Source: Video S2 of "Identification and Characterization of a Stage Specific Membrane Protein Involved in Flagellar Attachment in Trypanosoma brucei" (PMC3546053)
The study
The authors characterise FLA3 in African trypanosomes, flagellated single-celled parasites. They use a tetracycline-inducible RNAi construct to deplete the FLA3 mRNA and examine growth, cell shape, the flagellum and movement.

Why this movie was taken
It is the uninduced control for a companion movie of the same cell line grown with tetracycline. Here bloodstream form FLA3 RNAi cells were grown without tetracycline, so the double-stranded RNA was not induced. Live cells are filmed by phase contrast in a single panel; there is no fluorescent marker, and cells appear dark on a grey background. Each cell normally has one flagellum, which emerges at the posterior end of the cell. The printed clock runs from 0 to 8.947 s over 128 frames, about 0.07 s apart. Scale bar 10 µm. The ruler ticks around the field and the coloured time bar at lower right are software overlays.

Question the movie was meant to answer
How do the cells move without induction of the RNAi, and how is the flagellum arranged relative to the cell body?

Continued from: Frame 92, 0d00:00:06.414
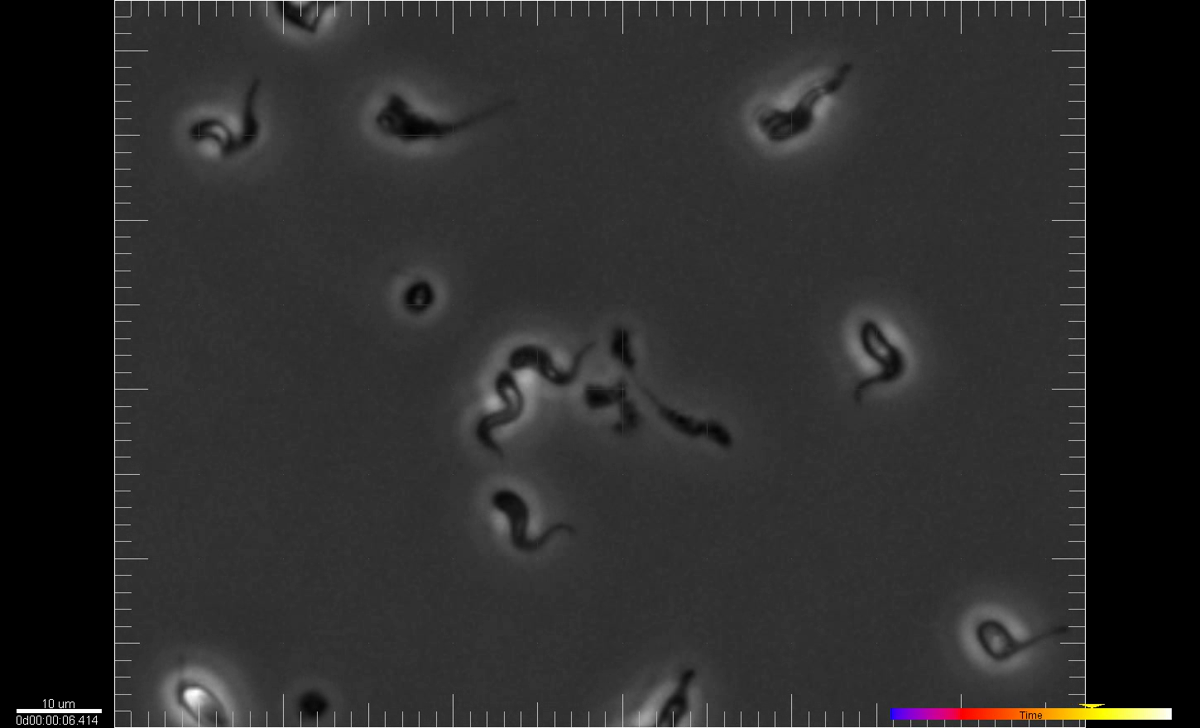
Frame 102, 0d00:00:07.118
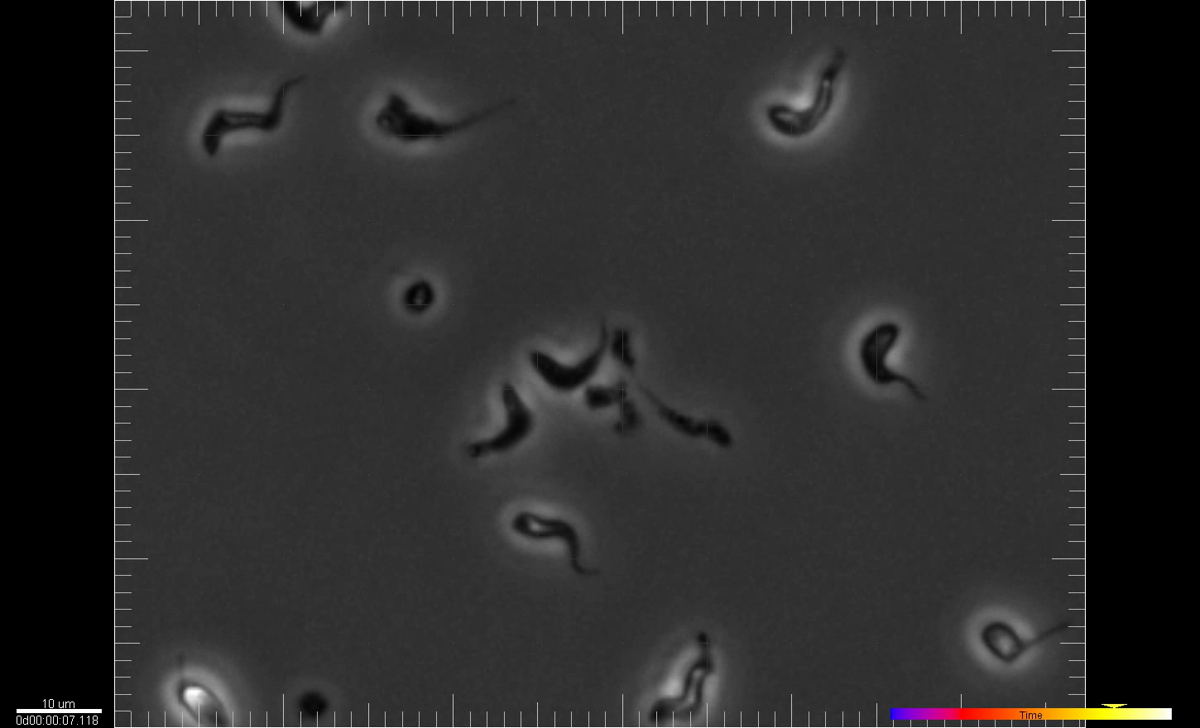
The joined pair comes apart in this interval, probably completing abscission. At about 6.6 s the two bodies unfold into one long arc, drawing the link out, and by about 6.8 s a gap lies between their blunt ends. It narrows and widens again as they bend, and is about 4 µm wide now. The upper daughter moves roughly 3 µm toward its thin end while the lower one bends away, so opposed, tip-first flagellar pulling probably helped break a bridge already thinned by cytokinesis. Both keep beating after release. Two entangled cells slipping apart, or a thread too fine to resolve, can't be excluded, but the long-lasting posterior link favours late division; bloodstream forms typically end division joined posterior to posterior (PMC4159584). The upper daughter's tip overlaps the immobile cluster for several frames and then shifts aside, so brief contact is possible.

The swimmer gains another 3–5 µm tip-first, and the cell at the lower edge extends further into view, also thin end leading. The upper-left cell hooks and reopens while gaining about 2 µm tip-first, and the upper-right cell gains about 1 µm. No flagellum visibly detaches from a moving body.

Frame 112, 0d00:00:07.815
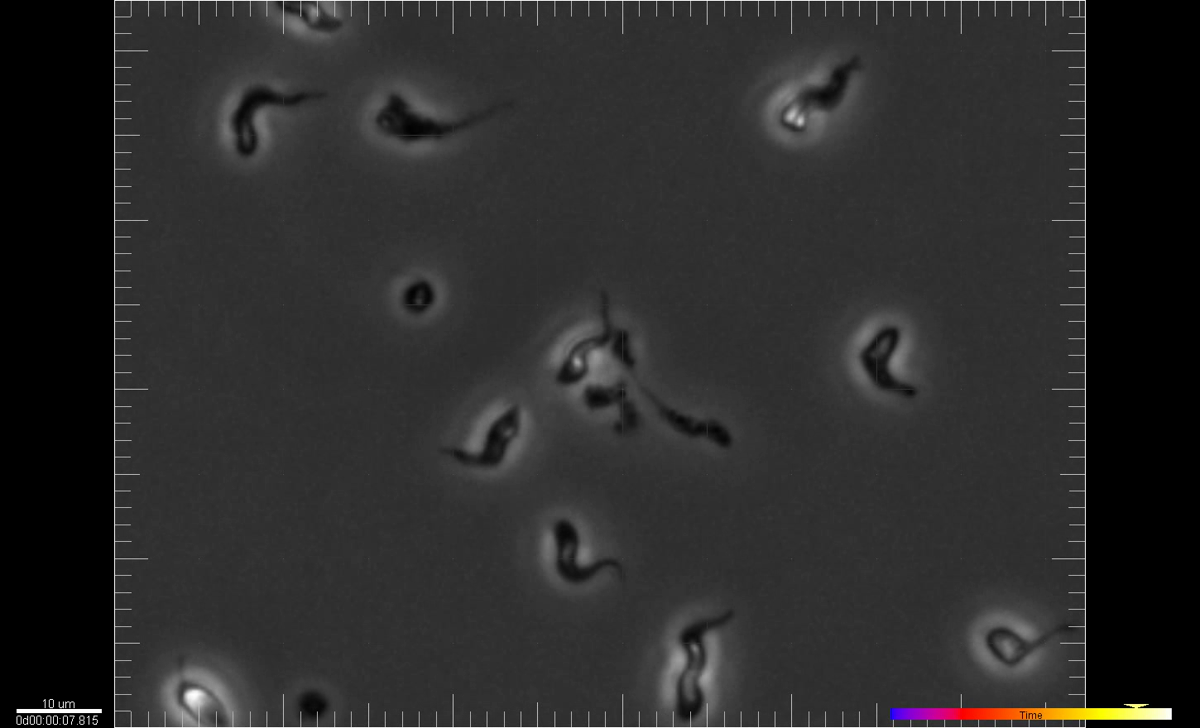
The two cells that came apart last interval are now separating under their own power, which strengthens the case for completed abscission over a thread too fine to see. Their blunt ends drift from about 4 to 6 µm apart. Each body moves roughly 2–3 µm toward its own thin end while bending independently, so each probably already has a working flagellum coupled to its body. The upper cell arches, straightens and then curls into a pale-centred fold as its thin anterior slides past the immobile cluster. The cluster is not displaced, so any contact must be weak.

The established swimmer gains another 3–5 µm tip-first, again cycling between pale and dark about every 0.4 s, as expected for rolling. The lower-edge cell, now almost fully in view, also advances several micrometres tip-first. The upper-left cell hooks and re-extends with its body shifted about 2 µm tipward, keeping its slow, steady pace. The upper-right cell gains about 1.5 µm tip-first, while the right-hand cell mainly refolds in place. No flagellum visibly separates from a moving body.

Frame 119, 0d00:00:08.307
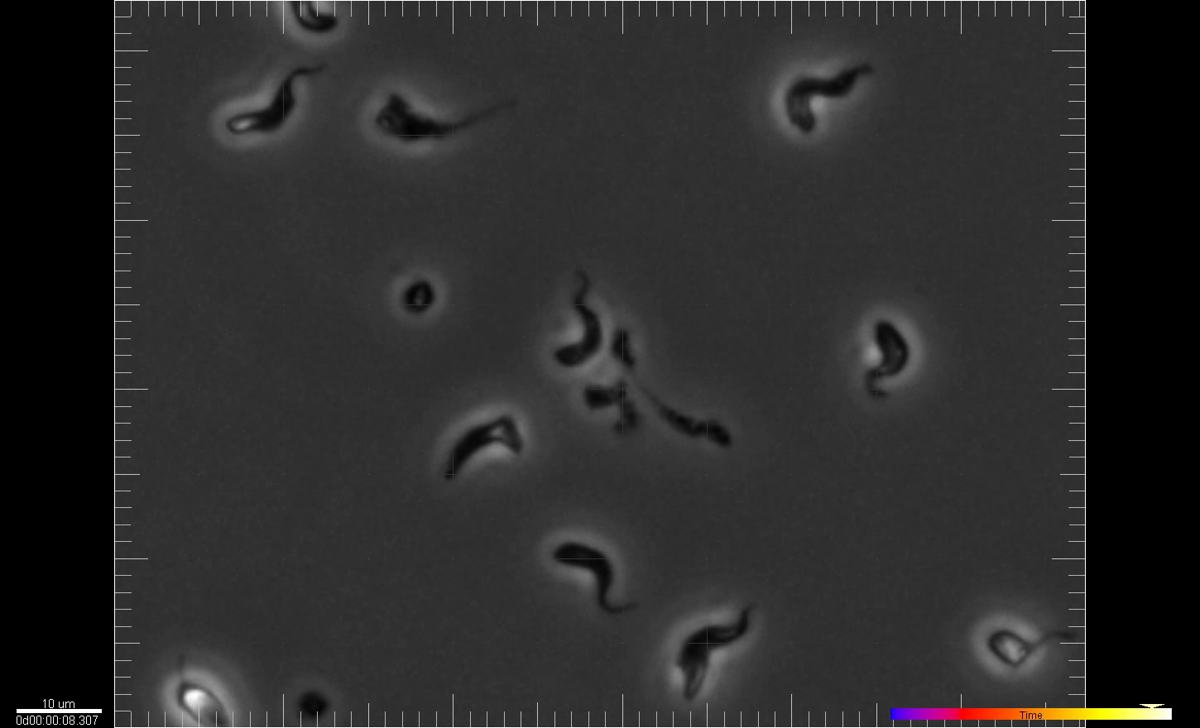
The two presumed daughters continue to part, but unevenly, as expected for cells with independently beating flagella. The gap between their blunt ends grows from roughly 6–7 to 9 µm. The upper one does most of the travelling, with both ends moving 2–3 µm tipward as it beats past the immobile cluster. The lower one straightens, then folds its blunt half into a hook and swings its tip about 3 µm with little net advance. No thread tugs them back, further favouring completed abscission.

The established swimmer gains another 2–3 µm in 0.5 s, near its usual speed. It turns pale-centred before darkening, consistent with continued rolling. The lower-edge cell advances only about 2 µm and mainly pivots.

The right-hand cell opens its loop and flips its thin end to the opposite side while its body barely moves, so its flagellum is active without producing travel. The upper-left cell gains about 1.5 µm tip-first as it rebends. In every moving cell, body and flagellum still bend together with no visible separation.

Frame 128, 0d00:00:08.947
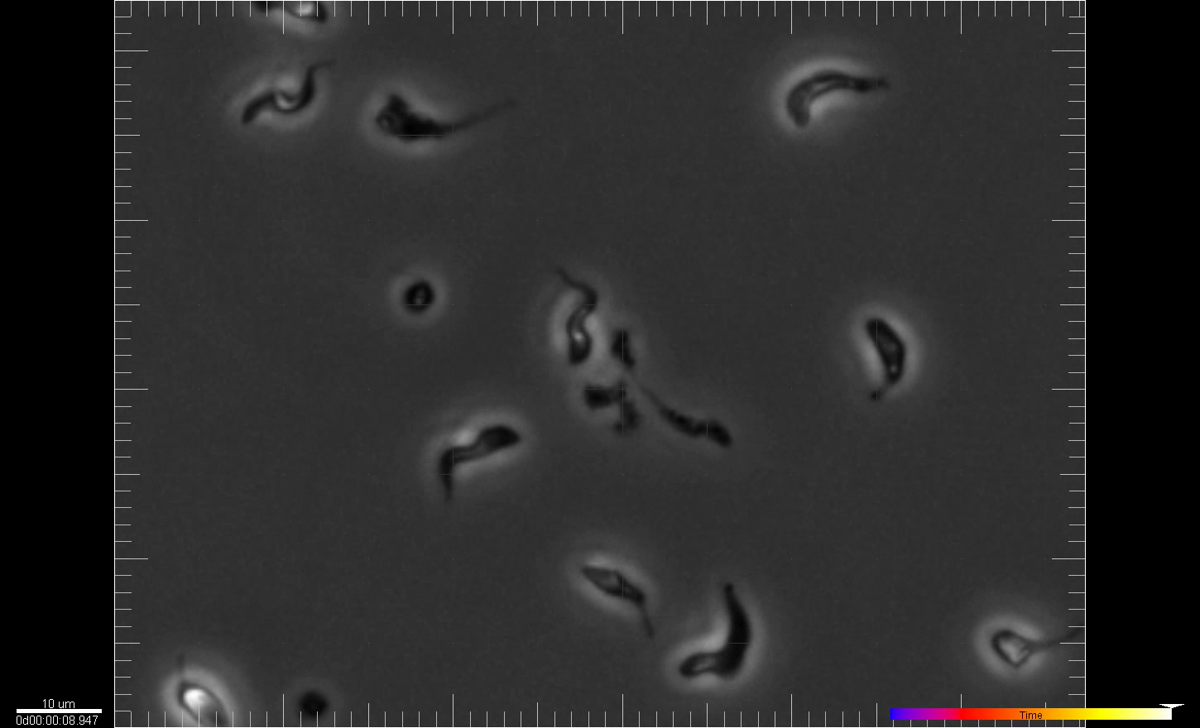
The uninduced cells end the movie as they began, with flagellar beating bending whole bodies and carrying them tip-first at very different speeds. The established swimmer gains another 3–4 µm in 0.64 s, and its paling and darkening about 0.4 s apart again fits rolling. The lower-edge cell now nearly matches it: it passes through a tight S and both ends shift about 3–4 µm tipward.

The presumed daughters have nearly stopped parting. The upper one curls and straightens beside the immobile cluster, while the lower one unfolds its hooked rear and extends its tip about 2 µm with its blunt end nearly fixed. Abscission probably freed them without guaranteeing a persistent run. The upper-left and upper-right cells each gain another 1–2 µm, so over the whole movie they have swum about 18 and 15 µm; the right-hand cell only rebends.

Across the movie, body and flagellum deform together, tapering to a thin anterior, with no resolvable detachment. In the induced companion movie, detached flagella stand out in phase contrast as long, thin filaments, and I see none here. That fits intact attachment with FLA3 expected present.

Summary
The uninduced trypanosomes swim by bending the whole body with a flagellum that, in other work, is tethered along it. Every cell with clear travel moves thin anterior end first. The steadiest swimmer covers about 48 µm in 8.9 s, near 5.5 µm/s throughout, close to the 5.7 µm/s average reported for bloodstream forms in culture (PMC3499580). Another cell enters tip-first from the lower edge from about 4.9 s and reaches roughly 4 µm/s.

Slower cells cycle through hooks, S shapes and loops that hide their progress. The upper-left cell still advances about 18 µm tip-first (2 µm/s) and the upper-right cell about 15 µm (1.8 µm/s), both fairly steadily. The right-hand cell gains only about 6 µm, nearly all before 5.8 s. Each heads toward its own tip while the presumed dead cells stay fixed, so these cells are swimming rather than drifting.

A pair joined by blunt, probably posterior, ends beats with little travel until about 6.6 s. It parts by 6.8 s, probably by abscission, and the cells move apart until about 8.3 s.

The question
This movie answers the question partly. It shows movement clearly: uninduced cells beat vigorously and swim tip-first, but at different speeds and with frequent bending and turning (compare 0, 2.402, 4.654, 7.118 and 8.947 s). About 14 frames per second is too slow to follow the roughly 18 Hz beat known from other work (PMC3499580), so wave direction stays unread.

Flagellar arrangement is mostly inferred. Bodies taper to a thin anterior, probably including the free flagellar tip, and body and process bend together without resolvable detachment (clearest at 2.402 and 4.654 s). In the companion movie of induced cells, at similar scale, detached flagella are plainly visible as long filaments beating away from the bodies. Their absence here is therefore informative and fits a flagellum attached along most of the body when FLA3 is present. Unlabelled phase contrast does not resolve its exit from the posterior pocket, its attachment line or a small local gap.

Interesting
1. Two cells linked at their blunt ends part at 6.6–6.8 s. Opposed flagellar pulling may help complete abscission. I am fairly confident they were dividing, since bloodstream forms typically end division joined posterior to posterior (PMC4159584), but less so about the force. Filming pairs with a membrane marker, with and without acute blockade of flagellar beating, would test this.

2. The steady swimmer alternates between pale-centred and dark irregularly, on average about every 0.4 s. It probably rolls about its long axis as it advances, and persistent swimmers are known to rotate at about 2.8 Hz (PMC3499580). Tilting through focus, or a fast beat sampled too slowly, could look similar. Confidence is moderate. Faster three-dimensional imaging with a surface-attached bead would measure rotation.

3. The upper-right cell is broad and its thin end repeatedly shows two short prongs, unlike the single tips of the other swimmers. It probably carries two flagella at an earlier stage of division, yet it swims steadily forward because both point the same way. A separated body tip and flagellar tip is the alternative. A flagellar label would decide.

4. The lower-right cell keeps a looped body throughout, moving its thin process but advancing only about 3 µm. It could be damaged, tilted or abnormally shaped. Local flagellar detachment from leaky RNAi is possible, but my confidence is low. Labelling the flagellum and attachment zone, measuring FLA3 in single cells and comparing the parental line would distinguish these.

